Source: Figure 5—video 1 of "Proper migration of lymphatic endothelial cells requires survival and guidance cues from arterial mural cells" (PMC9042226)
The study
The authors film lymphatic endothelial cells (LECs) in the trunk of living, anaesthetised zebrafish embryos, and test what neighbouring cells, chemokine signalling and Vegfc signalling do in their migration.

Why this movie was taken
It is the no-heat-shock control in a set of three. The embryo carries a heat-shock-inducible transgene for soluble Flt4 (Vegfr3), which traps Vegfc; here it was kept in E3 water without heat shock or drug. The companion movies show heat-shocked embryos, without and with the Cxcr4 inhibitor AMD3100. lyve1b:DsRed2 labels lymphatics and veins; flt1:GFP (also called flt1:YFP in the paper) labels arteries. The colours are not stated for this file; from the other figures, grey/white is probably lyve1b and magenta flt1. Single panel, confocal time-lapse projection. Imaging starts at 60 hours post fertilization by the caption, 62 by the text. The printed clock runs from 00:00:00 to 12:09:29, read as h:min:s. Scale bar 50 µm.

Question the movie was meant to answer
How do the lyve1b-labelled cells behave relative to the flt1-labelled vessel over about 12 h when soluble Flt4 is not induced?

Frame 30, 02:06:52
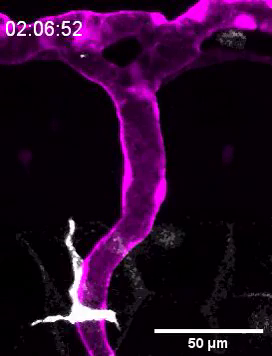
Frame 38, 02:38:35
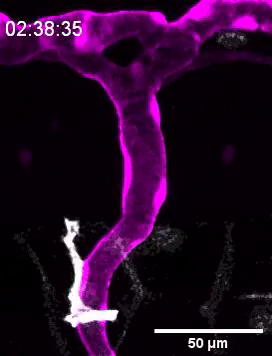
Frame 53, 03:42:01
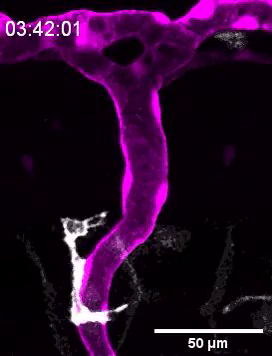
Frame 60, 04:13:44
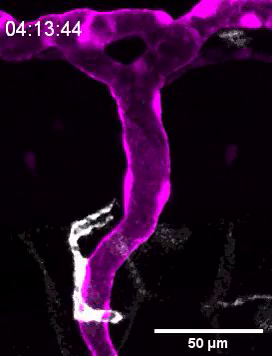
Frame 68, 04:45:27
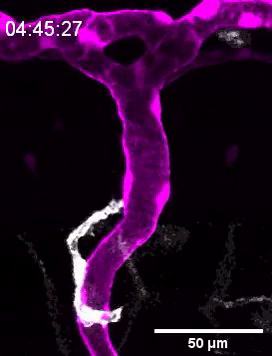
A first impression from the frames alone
The LEC leaves the artery at its bend, then turns across open space and rejoins the wall above it. Seen: the process runs straight dorsally off the oblique wall, stalls, loses a branch pointing away from the artery, and grows one toward it that touches above the bend by 04:45. Known: arteries are preferred LEC routes, and Cxcl12-Cxcr4 and mural cells are candidate cues. Inference: reorienting before visible contact suggests a cue acting over several micrometres, or an unlabelled mural cell or matrix bridge. Random probing followed by capture is the alternative.

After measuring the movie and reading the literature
Lymphatic cell overshoots artery's bend, then reconnects above
In one embryo a growing lymphatic cell pushed an arm straight past a bend in a small artery, paused, turned back and touched the artery higher up; one other movie of the same paper shows nearly the same thing ending on a support cell, and the paper already describes it.

What cannot be shown comes first. The cause of the turn is untested: mural cells and chemokine are not labelled in this movie, there is no depth, sampling is 31.7 min, and the one AMD3100 movie opened also carries soluble Flt4 and its cell regresses.

Zebrafish trunk lymphatic cells leave the horizontal myoseptum and climb beside intersegmental arteries. In this control embryo the leading process of one cell shoots dorsally where the artery slants away. Its tip holds the same height for three time points, 15.7 to 17.9 um from the nearest wall, while its lower part stays against the artery. At 03:10 a thin branch points away and a blunt lobe already faces the artery. By 03:42 the first is gone and two prongs cross the gap, touching the wall above the bend by 04:45. Vessel shift is at most about 1.6 um and cannot produce this. The observation stands with two corrections: only the process departs, and the lobe facing the artery precedes the loss of the away branch.

Does turning before contact show a cue acting at a distance? Not on this evidence. In Figure 1-video 4, with mural cells green, another cell rises straight, forks, loses the far branch and arcs onto a bright mural cell. That repeats the sequence. But there the gap to bright signal fluctuates instead of falling steadily, the first contact is lost and regained, and a dim pdgfrb+ arm is met before the turn. Probing with contact stabilisation, perhaps biased by a local cue, fits both events; a long-range gradient is not needed, and random probing is not excluded by two events. In the main movie the stall falls at the edge of a faint background zone, which may be tissue or display.

The wide detour is in 2 of the 5 movies with a climbing cell. The other three show milder or hugging routes by eye, so it is not a rule.

The paper already contains it. Its text says LECs extend and regress protrusions and reach towards mural cells, 18 of 21 following them. Figure 1E prints an almost identical elbow, Figure 5B prints this sequence, and a supplement shows a milder version. A Cxcl12b-Cxcr4a-dependent search by brain capillary tip cells is a close relative.

What is left is small: whether branch choice depends on distance to artery, mural cell or tissue edge. Optical sections every 2 to 5 min with all three labelled, over many bends, would decide it.

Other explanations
1. Random probing and capture with no distance cue, about 25%. For: away branch and towards lobe coexist at 03:10, away spur recurs at 06:20; in video 4 the gap fluctuates and first contact is lost. Against: both cases (2 of 2) end on the arterial side. Two cases cannot decide. Test needed: branch angles over many bends; not possible with these movies.

2. Tissue edge or dim pdgfrb-low/matrix bridge turns the process, about 15% as main cause. For: stall at the edge of the grey zone in 1 of 1; dim pdgfrb+ arm met before the turn in 1 of 1. Against: the edge may be display processing; whether it moves with tissue was tested and not resolvable (onset scatters by 12 px); no depth.

3. Projection effect, under 5%. A lateral gap of 15-18 um is a minimum separation of the tip from the labelled wall, so the detour is real; contact with something unlabelled is not excluded.

4. Drift, repeated frames or clipping: measured; too small to create the detour.

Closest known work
Nearest: PMC9042226 (opened; the source). Same behaviour and same explanation, with mural cells labelled. Left as new: only the gap and timing measured at one bend.

PMC12702683 (opened, passages): zebrafish brain capillary tip cells extend and retract protrusions in various directions, then go straight to the target vessel; the switch needs Cxcr4a and Cxcl12b. Same form; differs in being blood capillaries in the hindbrain.

PMC7264274 (not opened; opening of the abstract only): fibroblasts and neuronal structures as sources of Vegfc-processing factors.

Bussmann 2010 and Cha 2012 (not found by searches 27 and 28, not read; known through the source text): arteries needed for LEC migration, arterial Cxcl12b as a guide.

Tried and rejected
Drift, repeated frames and a faint strand hidden by display scaling. A first segmentation of Fig 1-video 4 at a fixed threshold lost the dim tip and was replaced by a background-subtracted one, which itself gives a fluctuating gap. AMD3100 as a test of turning: in Fig 5-video 3 soluble Flt4 is also induced and the LEC fragments without passing the bend. AMD3100-alone movies (Fig 4-videos 3, 4, 7, 8) could not be opened: all 5 openings were used. Whether the background edge moves with tissue was not resolvable.

